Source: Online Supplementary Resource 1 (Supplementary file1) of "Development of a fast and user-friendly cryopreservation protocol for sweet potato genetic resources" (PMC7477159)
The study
The authors develop a droplet vitrification protocol for storing meristems of sweet potato (Ipomoea batatas) in liquid nitrogen. They compare preculture, meristem position (apical or axillary), plantlet age, loading solution time and regeneration medium, using in vitro-grown plantlets of ten cultivars.

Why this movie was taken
It is a demonstration of the manual excision of meristems under a binocular microscope, the step before any cryoprotective treatment. The text cites it after describing both apical and axillary excision; whether the file shows one type or both is unsure. The cultivar is not stated. There is no fluorescent marker or stain; colours are those of the tissue and lighting. It is a single round field of view. A dark grid lies behind the tissue; the paper uses millimetre paper in a related figure but does not state the grid spacing here. No clock or scale bar is visible in the frames supplied; timing and playback speed are not stated.

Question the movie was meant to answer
How is meristem tissue excised from a sweet potato plantlet, what is done to the surrounding tissue, and what does the final piece look like?

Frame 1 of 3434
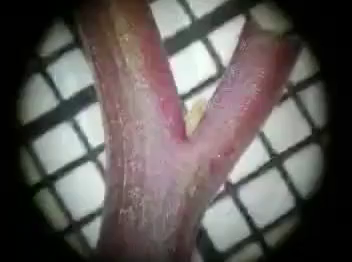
This is a sweet potato node, with an axillary bud seated in the angle between the stem and a leaf stalk. The thicker axis is probably the stem; the thinner branch ends bluntly, as expected of a petiole whose blade has been trimmed away. Both have a strongly pigmented surface, probably from anthocyanin in the vacuoles of their outer cells, whereas the small body in the axil is pale, consistent with young bud tissue.

In such buds, a tiny dome of dividing cells lies beneath overlapping leaf primordia. Auxin exported from the shoot tip normally restrains its outgrowth, with help from strigolactone and from the tip's strong demand for sugar, which keeps the bud short of it; losing the tip or being isolated can release the bud to form a new shoot (worked out mainly in pea and Arabidopsis, PMC10231355). That capacity makes the bud a useful propagule. Meristem cells are also small, densely cytoplasmic and poor in large vacuoles, so they generally tolerate dehydration and vitrification better than the water-filled cells of stem and petiole. Excision therefore aims to remove the mature tissue while sparing the dome.

For now the bud is still attached and wedged in its axil, with no instrument in view and the node uncut around it. The meristem itself is hidden, so its condition cannot yet be judged.

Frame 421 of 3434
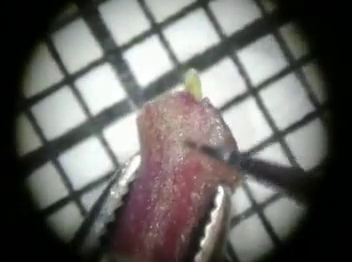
The bud is being separated from the mature organs around it while still rooted in the node. The petiole is cut first, leaving a short stub. The stem above the node then appears to be severed after the piece is turned over, leaving the bud standing free on a short stem block. Its curved, pale outer parts, probably young leaf primordia, look intact and still hide the dome.

Removing the upper stem also cuts off any auxin stream from above that was helping to restrain the bud. Release would take hours to days, so no outgrowth is expected here. The lower stem still joins the bud, probably through its vascular traces, but cut vessels and exposed surfaces can now lose water. Cells at the cuts probably begin calcium, reactive oxygen and jasmonate wound signalling, none of it visible here.

The blade now lies across the node well below the bud, so this cut would shorten the block while keeping the meristem at a safe distance.

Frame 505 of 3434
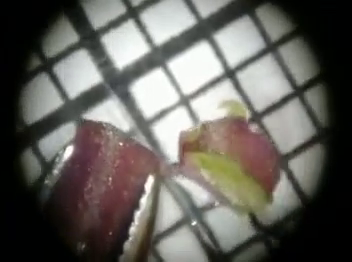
The nodal block is cut almost entirely from the lower stem, ending most of the bud's supply from below. The blade passes through the stem beneath the bud and the block tips sideways, although a thin strip, probably uncut epidermis and outer cortex, still seems to hinge it to the stem.

The broad new wound is yellow-green inside a pigmented rim. This supports the earlier idea that anthocyanin is concentrated in the outer cells, while the inner tissue probably contains some chloroplasts and little red pigment.

A cut this deep must sever most of the xylem and phloem, so water, sugars and root-derived cytokinin and strigolactone can no longer arrive normally. The bud now depends mainly on what the block holds, and the large wet face makes drying a real risk. Its hooked, pale leaf primordia remain attached and look uncrushed, but they still cover the dome, and much mature stem tissue remains to be removed.

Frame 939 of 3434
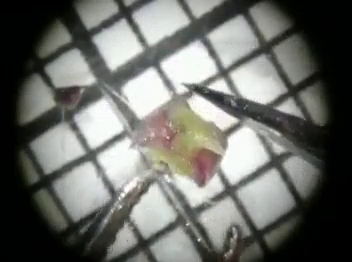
The bud is now free of the main stem and is losing the mature tissue on either side. Once the nodal block is loose, its anatomy is clear: two yellow-green cut faces, probably the larger stem and the smaller petiole stub, flank a pointed bud in the pigmented axil. The blade passes between bud and larger face, and that stem portion comes away. The remaining piece is then turned, with the blade tip working close beside the bud; whether the petiole stub has also been shaved is unclear.

This cut probably severs much of the bud's vascular connection with the stem, but the bud keeps a small base of attached tissue. Removing bulky, vacuolated parenchyma also shortens the path that cryoprotectants must later diffuse and leaves less water to freeze.

The outermost primordium still looks intact, greener at its base than at its tip, probably because chloroplasts are unevenly developed. It still hides the dome, so meristem survival cannot be judged.

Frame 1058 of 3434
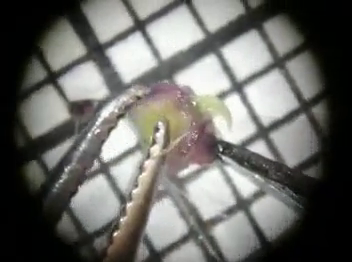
The bud is being cut away from the green tissue left on one flank, probably the petiole stub, but that slab has not yet come free. The blade enters between the bud and the stub's cut face and works back and forth along the same line, and the slab shifts behind it with its dull rim of skin showing beyond the blade. The cut is therefore deep but unfinished. It probably divides the vascular strands that run from the petiole into the node just below the bud, whose own traces must lie close by.

The forceps then roll the block until the bud's outer primordium projects freely from the far side, still hooked and apparently unbroken. The turn exposes a broad yellow-green cut face framed by pigmented outer tissue, showing that more stem or petiole remains than my last note implied. The forceps press on this expendable tissue. Its large, vacuolated cells probably rupture under the tips, whereas crushing the small dome could destroy the cells needed for regrowth.

Sweet potato stems contain latex-producing cells, and damaged tissue can brown as phenolics meet oxidases; neither latex nor browning is evident here. The primordium shows no obvious wilting, though this cannot establish that the hidden meristem is unharmed.

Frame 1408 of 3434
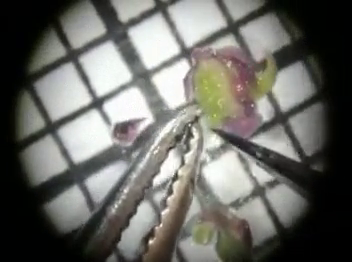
The bud loses the mature slab on one flank and is then trimmed beyond its base. The partly cut slab, probably the petiole stub, swings out from beside the primordium on a pigmented hinge and ends up lying apart from the block, so one of the two organs that flanked the bud is now largely gone. The hooked primordium is left lying along paler green tissue, with a pigmented, sharp-cornered remnant of the node extending past its base. The blade slices repeatedly at that remnant, on the side away from the primordium's tip, and works its skin loose until a thin pigmented flap hangs from the edge of the block.

This is a delicate place to cut, because in such buds the dome sits near the base of the primordia, not at the visible tip. A thin collar of tissue should spare it and keep the primordia attached. The loose flap shows how thin the anthocyanin-bearing layer is, as it separates as a sheet from the green tissue beneath.

After rolling, the block shows a broad, wet, yellow-green face. Its brighter look may mean a freshly opened surface, or only a better viewing angle. The primordium keeps its curve, so there is no clear sign of collapse from water loss; its darker tip lies over the background grid and is not good evidence of browning.

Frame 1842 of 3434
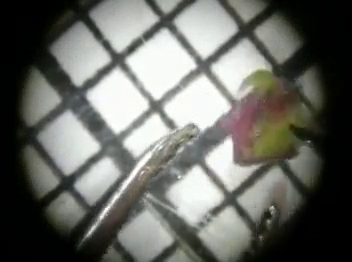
The nodal block loses one more shred of skin and then rests, which gives a brief check on the isolated tissue. The pigmented flap hanging from its edge is held in the forceps while the blade cuts it free, and the block keeps a straighter lower margin. The flap, the petiole-side slab and an older pigmented scrap are then cleared away.

The block lies untouched with its broad cut face exposed. That face stays glistening and keeps the same yellow-green throughout, without obvious browning, so a film of sap probably still covers the opened parenchyma. The primordium keeps its curve, suggesting that its cells retain turgor despite having lost their supply. Seen over a white background, its tip is pale, which supports reading the earlier dark tip as background rather than injury.

The block looks larger only because the magnification has increased. At the end it is rolled over, bringing the primordium uppermost, and the blade reaches the green cut face, away from the primordium's tip. Further removal of mature tissue probably follows, but no new piece has come free since the flap, and the dome remains hidden.

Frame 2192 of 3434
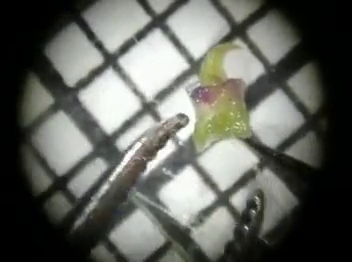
The nodal block now loses much of its remaining skin beside the bud, following the petiole-side slab and the small flap. The forceps grip the green base while the blade makes repeated passes down the flank facing away from the primordium, and a strongly pigmented slice comes off on the blade. The block is clearly narrower afterwards, so the slice probably took some ground tissue as well. What remains is mostly wet, yellow-green inner tissue, with pigment persisting as a collar around the bud's base. This strengthens the view that anthocyanin is confined to the outer layers.

That slice probably took the waxy cuticle with the epidermis. Without this barrier, cryoprotectant could later enter faster, but the exposed parenchyma also dries sooner.

The primordium still curves firmly to a fine tip. In such buds, faster growth on a primordium's outer side bends it inward, roofing the dome. The dome probably lies near its base, close to the pigmented collar, so the green block below serves as a disposable handle.

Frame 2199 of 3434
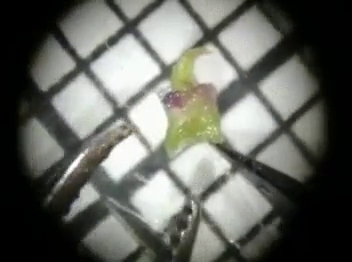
The bud and its nodal block do not visibly change over these few frames. The block keeps its place against the grid while the whole view shifts, and one tool draws back from its flank without taking tissue. The primordium holds the same hook and the green face stays wet, but this is too short to test for drying, browning or wound responses.

The pause does show how much mature tissue is left. The green block is still wider than the primordium, and pigment persists as an uneven collar beneath it, darkest at one corner, where some epidermis and outer cortex have probably escaped the blade. A duller, amber patch within the green face may be exposed vascular tissue or pith, though uneven lighting could also explain it. The dome is still covered, so the piece is probably not yet at its final size.

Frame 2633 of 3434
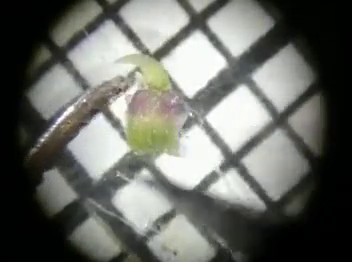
The bud and its block first lie untouched, then are worked over without visibly losing tissue. During the rest the primordium keeps its hook, so it probably remains turgid. The cut face loses most of its sparkle, perhaps because its sap film is evaporating or soaking in, although changed lighting or focus could do the same. No spreading browning appears. As the glints fade, the patch noted earlier stays in the same place and shows as a straight-edged, darker olive triangle. Uneven lighting is therefore an unlikely explanation; a separate cut facet, or deeper tissue such as pith or vascular strands showing through, fits better.

The forceps then turn the block, and the blade lies across its green base and beside the bud's base, but the base springs back whole and no piece comes away. When the block is set down, the hook points the opposite way and another face shows. Here anthocyanin forms a broad band beneath the bud and fades into green tissue with faint lengthwise streaks, possibly cell files or vascular strands. Pigment may therefore vary along the node as well as with depth, unless this face still carries skin. A pale, translucent flap at one edge is probably loosened outer tissue. The dome remains covered, and the bulky base has still to be removed.

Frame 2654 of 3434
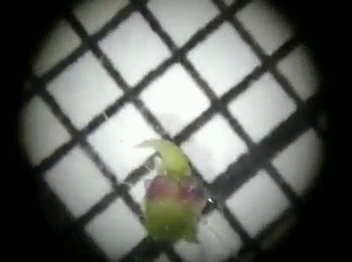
The bud and its nodal block do not visibly change in these few frames. Both tools withdraw without taking tissue, and the view then shifts, with the block keeping its place on the grid. The primordium holds its hook with nothing supporting it, as expected of turgid young tissue, though the interval is too short to test for water loss. The green base looks duller only after it moves toward the dimmer edge of the light, so this is not evidence of browning.

The unobstructed view shows the anthocyanin band split into two patches on either side of a paler strip below the primordium. The strip may be thinner or partly shaved skin, or simply cells with less pigment. Pale, translucent material also lies inside the hook, near where the dome is expected. It could be a younger primordium, a shred of tissue or a film of sap, so the dome itself cannot be identified yet.

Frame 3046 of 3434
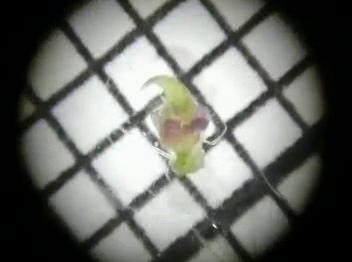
The bud loses much of its remaining stem tissue, leaving a far slimmer explant. With the block gripped in the forceps, the blade works along its side and frees a thick, wet green chunk, which is carried away and lies discarded nearby. This bears out the green block's role as a disposable handle. Seen edge-on, what remains tapers to a narrow green wedge below the pigmented collar. Rolled back into profile, it shows the hooked primordium still curved and attached.

The chunk was probably mostly vacuolated ground tissue with some vascular strands. Its loss leaves less freezable water and shorter diffusion paths for cryoprotectant, but more cut surface per volume, so drying becomes more urgent. Pale flaps beside the collar are probably thin remnants of cut skin or cortex.

The translucent material inside the hook is no longer distinct, which favours a film or shred over a younger primordium. The dome, presumably between primordium and collar, stays hidden.

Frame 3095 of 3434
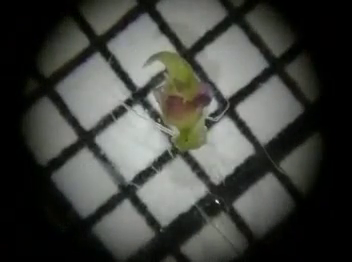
The explant does not visibly change over this short interval: nothing touches it, it keeps its place on the grid, and no more tissue is removed. The primordium holds its hook unsupported, so its cells probably remain turgid despite the larger cut surface, although this is too brief to test for drying. The deeper colour at the end comes with a dimming of the whole view, so it is not browning or new anthocyanin.

The dimmer light makes the pigmented collar easier to read. It has a sharp, scalloped upper edge against the primordium's base but fades gradually into the green wedge below. That edge could be the rim of a small outer leaf organ or of skin left by the blade. A tiny dark spot in the wedge may be a cut vascular trace or a pit.

The explant spans about one and a half grid squares, or roughly 1.5 mm if this is millimetre paper. The dome remains hidden.

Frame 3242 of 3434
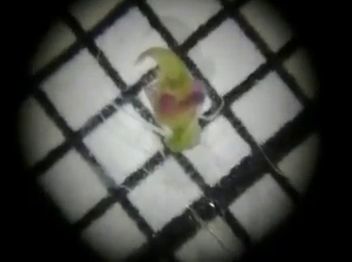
The explant stays unchanged and untouched, and keeps its place on the grid while the view drifts. Having been left alone since the last big cut, it is probably at or near its final form: a hooked primordium, a pigmented collar and a small green base, with the dome still covered. That cover is useful, because in such explants a few retained primordia shield the dome from the blade and from drying, and the base gives forceps something to hold.

The primordium's curve and fine tip persist, so there is no sign of gross turgor loss, and the cut wedge does not brown. A dusky patch at the primordium's base also holds steady. It is probably anthocyanin or overlapping younger organs showing through, rather than a developing wound reaction.

The dark spot I suggested might be a vascular trace blurs out as the image softens, so that reading is weak. Whether the meristem is alive can only be shown by regrowth.

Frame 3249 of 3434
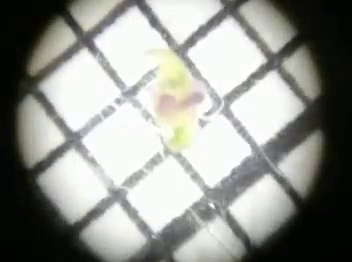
The explant itself does not change over these few frames. It keeps its place on the grid and nothing touches it. The whole view brightens, grid lines included, so the paler collar is not anthocyanin leaking from damaged vacuoles, and the seemingly shortened primordium tip is thin tissue lost in the glare rather than wilting.

The stronger light does show which tissue absorbs most. The two pigmented patches of the collar persist, as expected where anthocyanin is densest or the skin is thickest, while the tissue around them washes out. The patch at the primordium's base, which I thought might be anthocyanin, now looks green, so thicker or overlapping chlorophyll-containing tissue is more likely. The core of the basal wedge also stays greener than its edges, probably because it is thicker there.

Younger primordia could lie within that basal patch, close to where the dome is expected, but neither can be resolved.

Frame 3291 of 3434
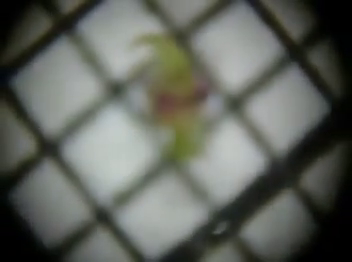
The explant does not visibly change: nothing touches it, no tissue is removed, and it keeps its place on the grid. It looks larger because the whole view enlarges, but it still spans about one and a half grid squares, so it has neither grown nor measurably shrunk from drying.

As the light dims, the primordium's fine hooked tip and the full green wedge reappear with their earlier outline, confirming that glare had hidden thin, living-looking tissue rather than tissue having wilted. The collar deepens as the grid darkens, so no new anthocyanin or browning need be invoked.

Bright spots flank the collar, and sharper glints lay there before the focus softened. They may mark a film of sap or water held around the base, which would slow drying, but scratches in the surface beneath could look similar. The softer image now hides younger primordia and the dome even more completely.

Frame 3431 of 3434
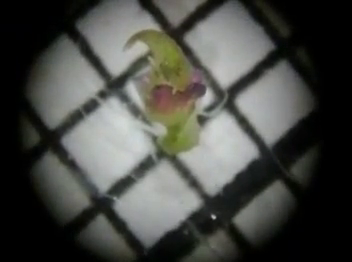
The explant ends the movie unchanged: no tissue is removed, and the hooked primordium, pigmented collar and green wedge return with the same outline once focus recovers. The primordium's smooth curve and fine tip suggest its cells are still turgid, and the cut base has not browned.

The scalloped upper rim of the collar stands clear of the primordium, supporting a cut edge of skin or a small outer organ. One corner forms a dark, rounded lobe, probably folded, anthocyanin-rich epidermis. In the wedge, a greener core lies beside a paler, thinner facet. The dark spot reappears there, so it is a real feature, perhaps a cut vascular trace or pit. The bright spots beside the collar resolve into pale lines like others across the grid, making blade scratches likelier than the sap film I suggested.

The final piece is therefore a covered bud on a small base, not a naked dome. Its meristem remains hidden, and only regrowth could show that it survived.

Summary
A sweet potato node carries an axillary bud, a hidden dome of dividing cells sheathed by young leaf primordia and normally restrained and supplied by the stem. The movie shows the bud being isolated; with no clock, times are frame numbers.

At frame 1 the pale bud sits between pigmented stem and petiole. By 421 the petiole is cut to a stub and the stem above is severed; by 505 the stem below is nearly cut through, ending most vascular supply. By 939 the bud is on a loose block and the larger stem portion is gone. A second slab, probably the petiole stub, is cut into from about 955, folds away near 1100 and lies clear of the block by 1405; a flap of skin follows at about 1447. A pigmented slice comes off by 2155 and a thick green chunk at about 2830, leaving less water-rich parenchyma to freeze and shorter paths for cryoprotectant.

From 3046 to 3431 the explant is untouched and unchanged. Its primordium keeps its hook, probably because its cells remain turgid. No outgrowth, browning or gross wilting appears. Survival of the meristem cannot be judged.

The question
The movie answers this partly, and only for an axillary bud. The node is cut away above and below the bud (349–505), then the tissue on either side is removed: stem first (655–721), then probably the petiole stub (955–1405). Skin (1423–1447 and 2083–2155) and green ground tissue (2755–2833) are trimmed last, while forceps hold mostly expendable tissue. Passes at 2533–2593 remove nothing visible.

The final piece (3095, 3431) is a hooked primordium on a pigmented collar and small green wedge, about one and a half grid squares long, or roughly 1.5 mm if the grid is millimetre paper. The meristem stays covered, so its exact position, primordium number and condition are not shown. Apical excision does not appear.

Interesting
1. Pigment is concentrated in the node's outer tissue and collar, while the primordium and cut interior are green (505, 2199, 3431); a flap of pigmented skin even peels away as a thin sheet (1399–1447). Anthocyanin may accumulate as epidermis and outer cortex mature. I am fairly confident of the pattern, less of the cause. Sections, pigment extraction and comparison across leaf ages and cultivars would test it.

2. The cut faces show no obvious browning or latex, and one left untouched keeps a steady yellow-green (1465–1789). Phenolic oxidation may be low in this young material, or the movie too short and coarse to reveal it. My confidence is low. Timed imaging with phenolic and oxidase assays, with and without an antioxidant, would tell.

3. The primordium keeps its hook despite losing its supply, even after the final large cut (1058–3431). Retained turgor is plausible, but fixed curvature from differential growth could also hold the shape, so confidence is moderate. Measuring water loss and curvature during controlled drying, then viability staining and regrowth with primordia kept or removed, would show whether they protect the dome.

